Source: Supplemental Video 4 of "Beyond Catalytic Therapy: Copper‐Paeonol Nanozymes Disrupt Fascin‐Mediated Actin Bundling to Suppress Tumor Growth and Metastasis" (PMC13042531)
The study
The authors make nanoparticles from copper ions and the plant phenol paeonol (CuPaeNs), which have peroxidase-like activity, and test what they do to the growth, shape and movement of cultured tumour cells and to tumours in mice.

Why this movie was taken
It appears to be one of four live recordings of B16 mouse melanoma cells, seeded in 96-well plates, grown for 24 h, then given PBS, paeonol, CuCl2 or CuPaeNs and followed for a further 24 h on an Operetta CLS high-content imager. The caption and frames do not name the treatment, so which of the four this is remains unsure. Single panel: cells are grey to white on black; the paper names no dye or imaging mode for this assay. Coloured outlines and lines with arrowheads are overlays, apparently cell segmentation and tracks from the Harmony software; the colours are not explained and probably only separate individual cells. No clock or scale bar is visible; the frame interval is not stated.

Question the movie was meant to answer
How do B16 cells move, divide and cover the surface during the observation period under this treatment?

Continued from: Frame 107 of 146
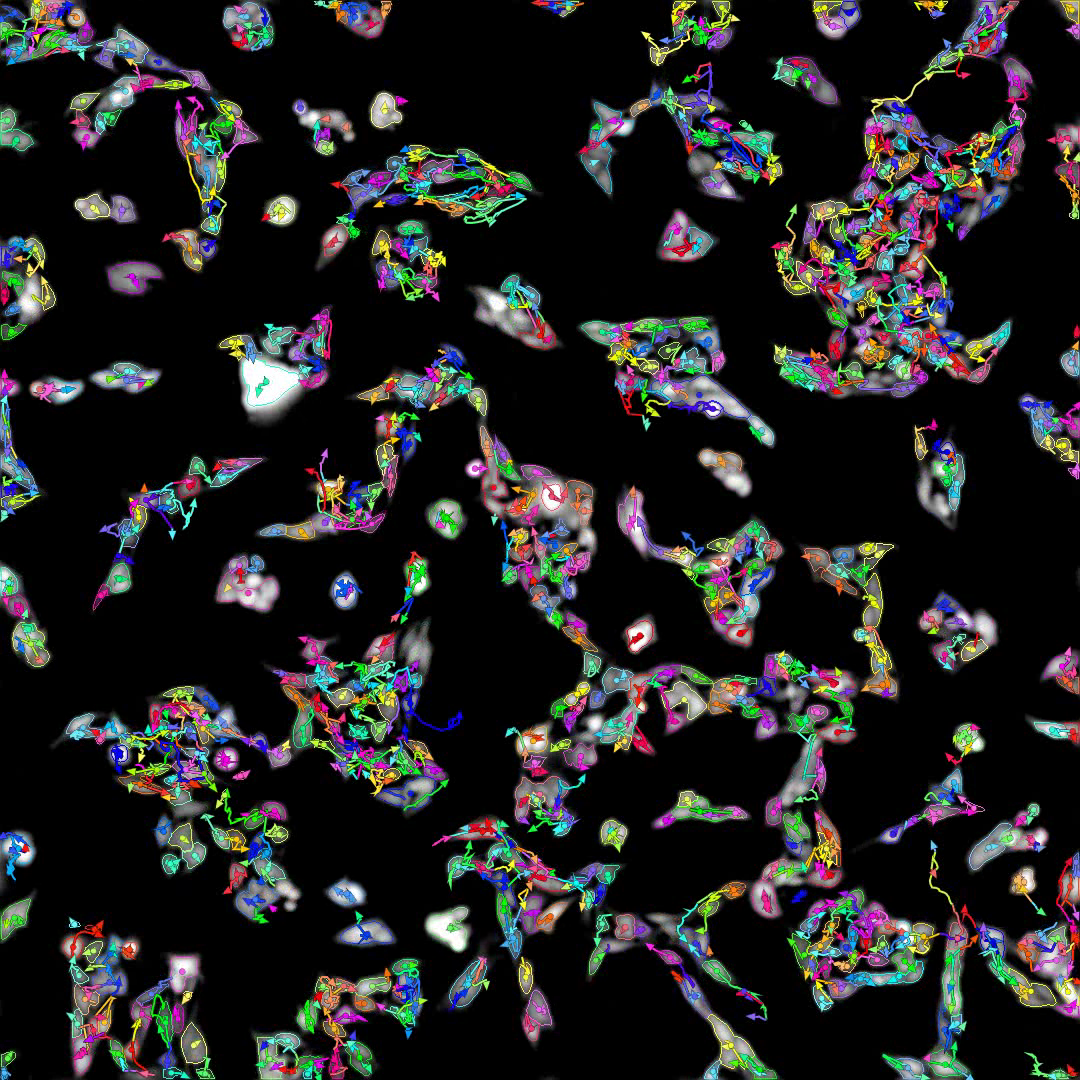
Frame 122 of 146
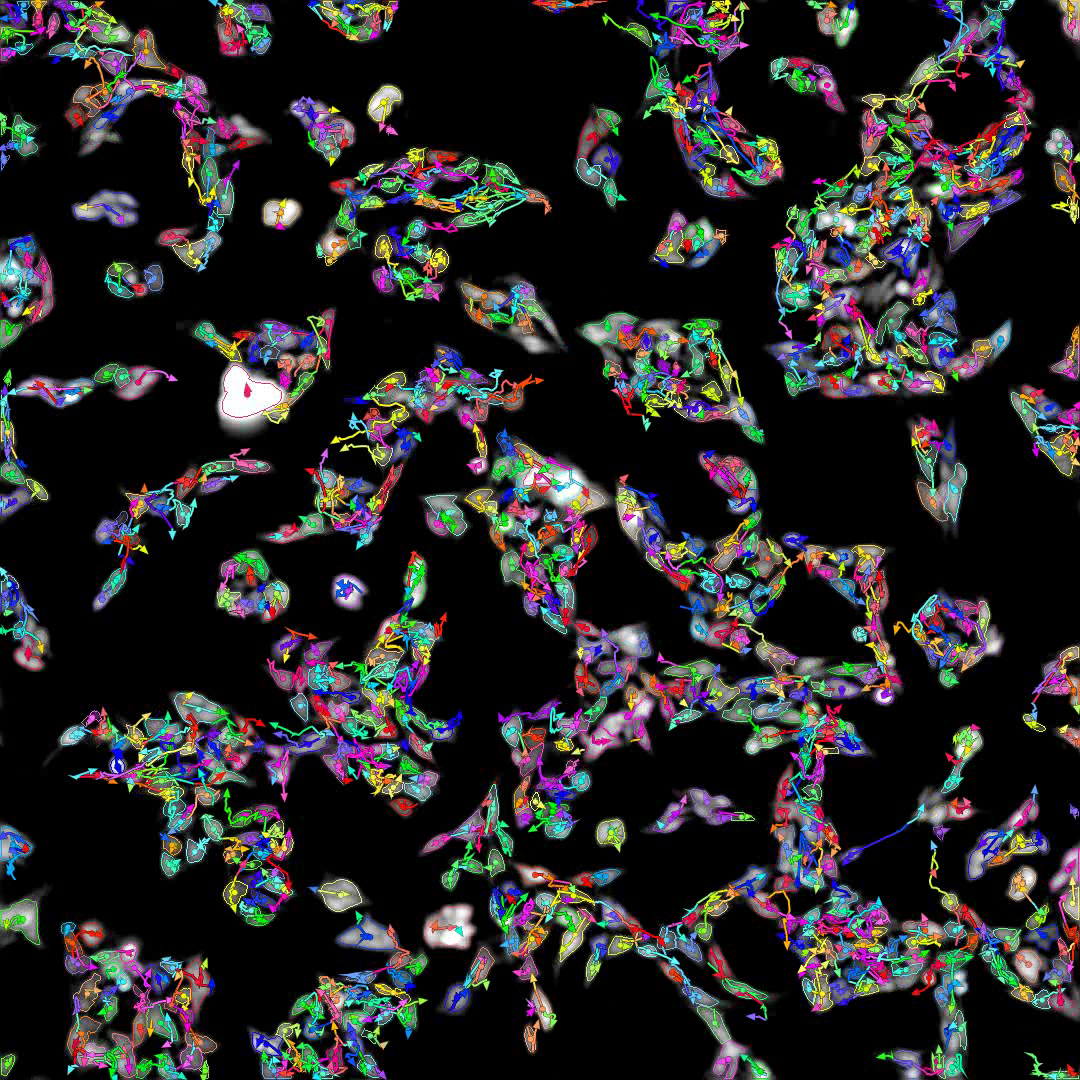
The B16 cells are closing their network into loops, as spreading and probably added cells push group edges across the remaining gaps. The formerly ragged cluster right of centre now reaches both the T-shaped cell's chain and the row below, enclosing a bare patch. The two lower-left groups also merge along a broader front.

Some long-compact cells rejoin the network. The one left of the central chain becomes angular and touches it. The one on the right stays bright and round until near the end, then gives way to flatter cells joined to the row, probably by respreading, although detachment is possible. The earlier suggestion of arrest therefore cannot apply to all compact cells.

Two knobbly clusters open into rings of separate, flattened bodies, which favours growth and spreading over blebbing death. Near the upper left, one flat cell is replaced by at least two bodies, probably a division. The very bright mass rounds up and stays thick, and the central dome brightens again, so contraction and piling persist while much surface remains bare.

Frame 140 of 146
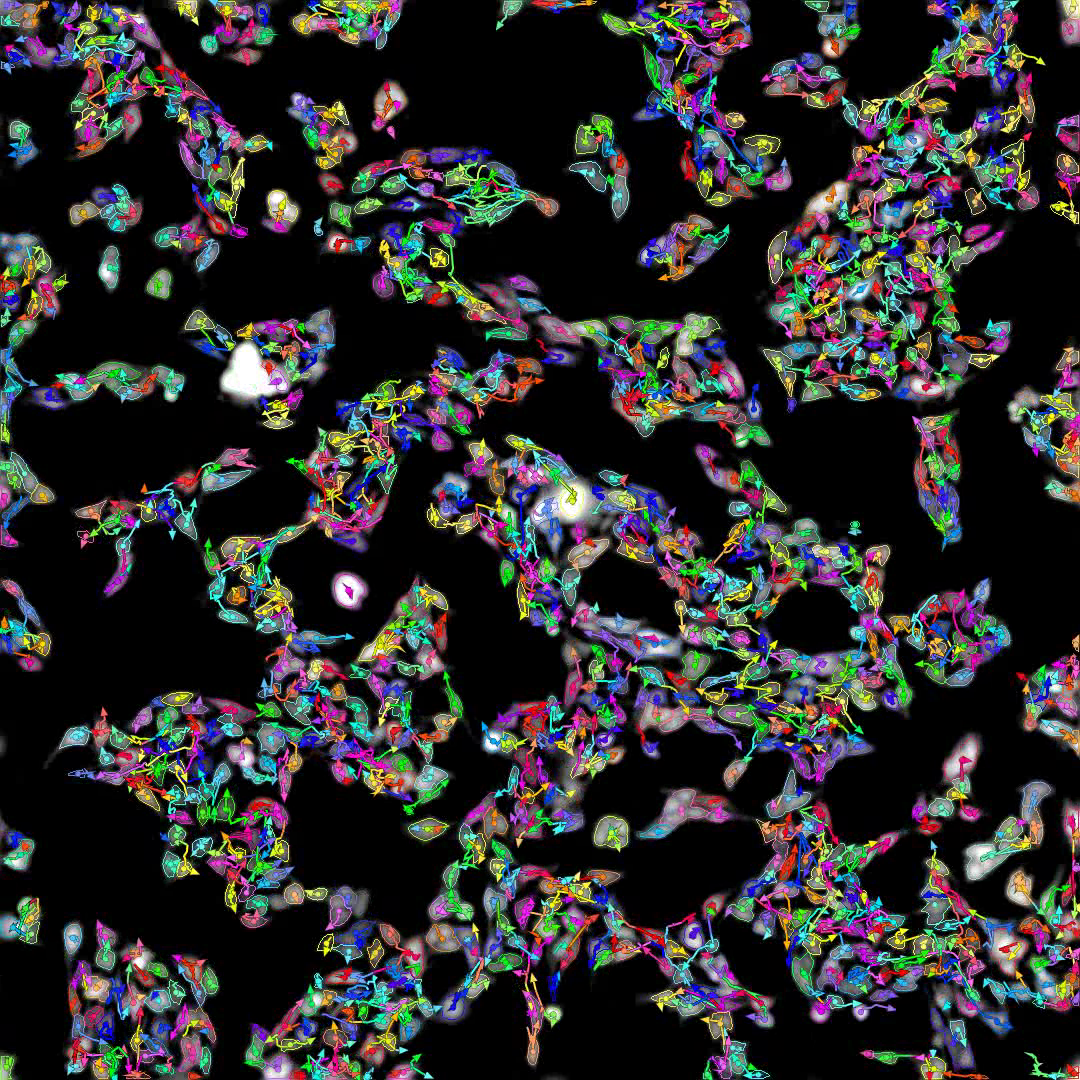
The B16 cells are joining their loops into a nearly continuous mesh, as edge cells stretch across gaps and the groups behind them become more crowded. The ring-shaped cluster left of centre gains a thin cellular bridge to the group above early on, then meets the group below. Cells above centre link the upper arc to its right-hand neighbour, and the central chain joins the T-shaped cell's chain. These bridges probably form by actin-driven spreading.

The large upper-right mass now contains many small, closely packed bodies, and the upper-left cells seen earlier as a probable division form a cluster of several. Together these strengthen the case for proliferation, although a reliable count is still impossible.

The isolated compact cell left of centre curls, pushes out small round lobes midway, then draws them in and ends smooth, bright and round. Reabsorbed lobes fit blebbing, or a division that failed to separate, better than completed cytokinesis.

The knobbly bright cell near the bottom gives way to flatter neighbours, so respreading is likelier than blebbing death there. One upper-left cluster instead separates into two bodies, showing that contacts remain reversible. The thick masses persist, so not every cell joins the expansion.

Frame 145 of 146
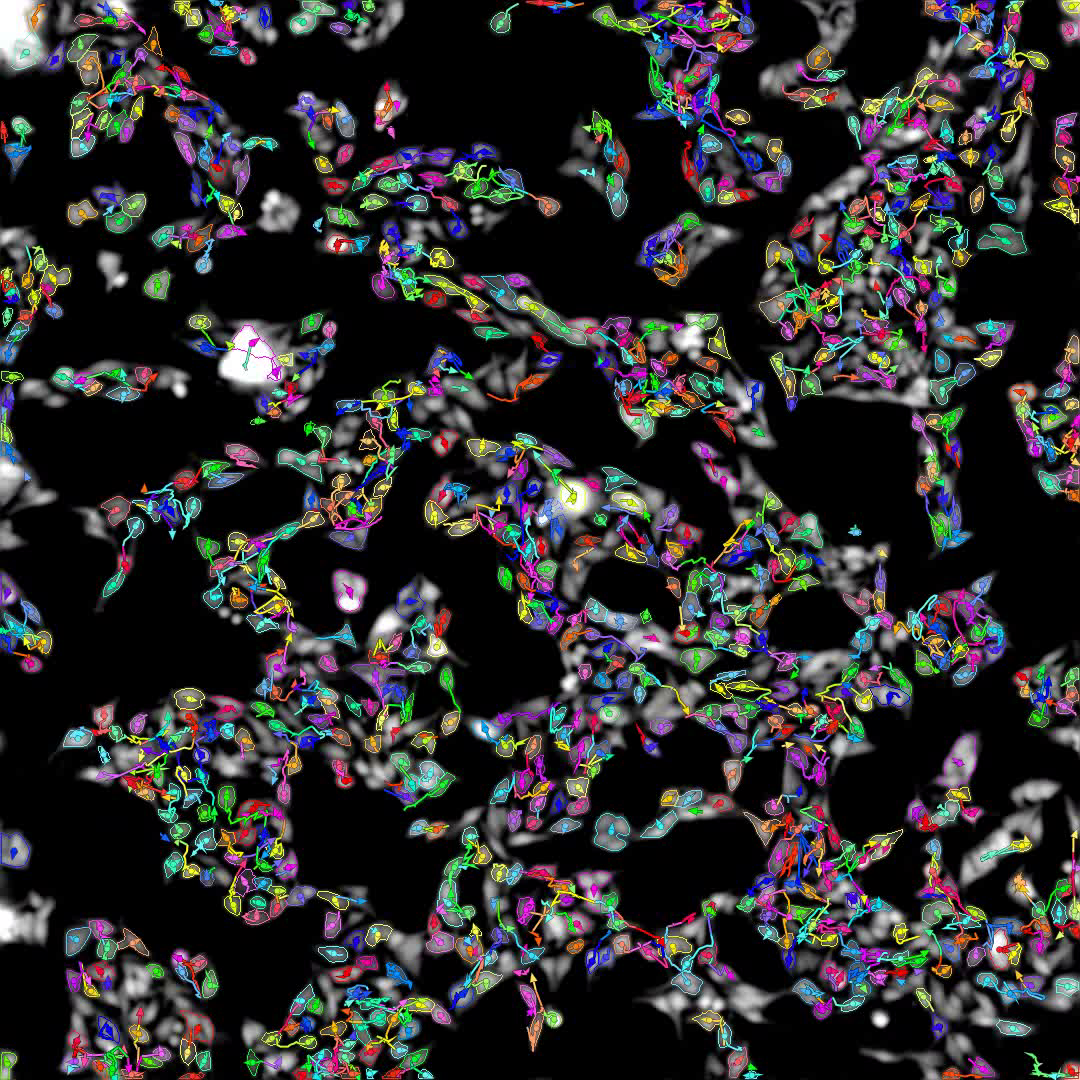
The B16 cells keep filling in their mesh rather than reorganising it, as expected over an interval that would last under an hour if the movie spans 24 h. The large upper-right mass spreads along its lower margin until it meets, at least thinly, the vertical strand beneath it, and a flat cell on its right side widens into bare space, probably by actin-driven protrusion. Many cells end without outlines or tracks, but their bodies remain, so this reflects lost tracking, not cell death.

Several compact cells change contour: the isolated one left of centre becomes lobed again after smoothing out, the round one below centre gains a notch, and two near the upper left turn knobbly. Division or blebbing could explain these; in the isolated cell the earlier lobes were drawn back in, so blebbing or another failed separation is as likely as a division. Below that cell, two bodies brighten, probably by rounding up.

By now the population is attached, more crowded and more connected, covering about half the surface against about a fifth at the start, which favours net growth with mainly local movement. In the study's companion recordings two wells expand to a similar extent and one hardly expands, so this well is not the visibly suppressed one, although none can be matched to a treatment here.

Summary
B16 cells spread by actin-driven protrusion, shorten by myosin contraction, and hold neighbours through weak, remakeable contacts. That mechanism is known from other work; the movie shows only its shape changes. Times assume about 10 min per frame: the 144 distinct frames would then span 24 h, but no clock confirms it.

The cells began as scattered singles, pairs and short chains covering about a fifth of the surface. Over the first 6 h (to frame 37) coverage hardly rose; cells mostly reshaped in place, and groups compacted, opened and respread. By about 15 h (frame 91) groups had fused into strands covering nearly a third, and several solitary cells had given way to clusters. By about 20 h (frame 122) the strands had closed into loops. At the end the cells formed a broad mesh over about half the surface, of many more, closely packed bodies, with large bare patches remaining. The added bodies make net proliferation the likeliest driver, helped by spreading and merging. A few thick masses and compact cells stayed apart, but the population never rounded up or detached.

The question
Partly. The cells move mainly by local reshaping: compact bodies that stayed isolated typically shifted by less than a fifth of their own diameter over 6 h (frames 37 to 73), and network growth came from group edges extending and meeting (frames 37, 91, 122). They probably divide: isolated cells and pairs become multicellular groups, and resolvable bodies rise roughly 2.3- to 2.6-fold. Published B16 doubling times of about 17 to 24 h (PMC3750233) predict 2- to 2.6-fold in 24 h, so ordinary growth could account for it, although crowding makes the count rough. Few single divisions could be followed to two spread daughters. Coverage rises about 2.8-fold, mostly after frame 91.

Two of the three companion recordings expand similarly, by about 2.5-fold or a little more, while Supplemental Video 2 rises only about 1.4-fold from a similar start and keeps its cells scattered. This well therefore shows no growth suppression of that kind. Treatments are unnamed and each recording shows one field, so it cannot be called the control, and a mild slowing cannot be excluded. Small displacements of isolated bodies occur in all four recordings, so they are not evidence of a treatment effect here.

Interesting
1. Several clusters become rings or smooth arcs around bare centres (frames 91 and 122), with roughly parallel tracks along the arc above centre. Cells may guide one another along shared edges, or outward spreading may simply empty the middle. The pattern is clear, the cause uncertain. Blocking myosin or cell-cell adhesion, with labelled nuclei, would test this.

2. The small compact cell left of centre stays in place while neighbours multiply. Around frames 127 to 134 it pushes out small lobes and draws them back in, is smooth and round by frame 140, then is lobed again in frames 143 to 145. It may be blebbing under stress or repeatedly failing to divide; I am fairly sure of the sequence, not of the state. A FUCCI cell-cycle reporter, a death dye and longer recording would separate these.

3. The mass left of the central chain brightens and swells until about frame 117, then becomes smaller and angular while neighbours spread around it, but never disperses. It may be cells piling up with strong mutual cohesion, some later spreading out, or dying cells. Piling is a moderate-confidence guess. Confocal stacks with nuclear and viability dyes would decide.

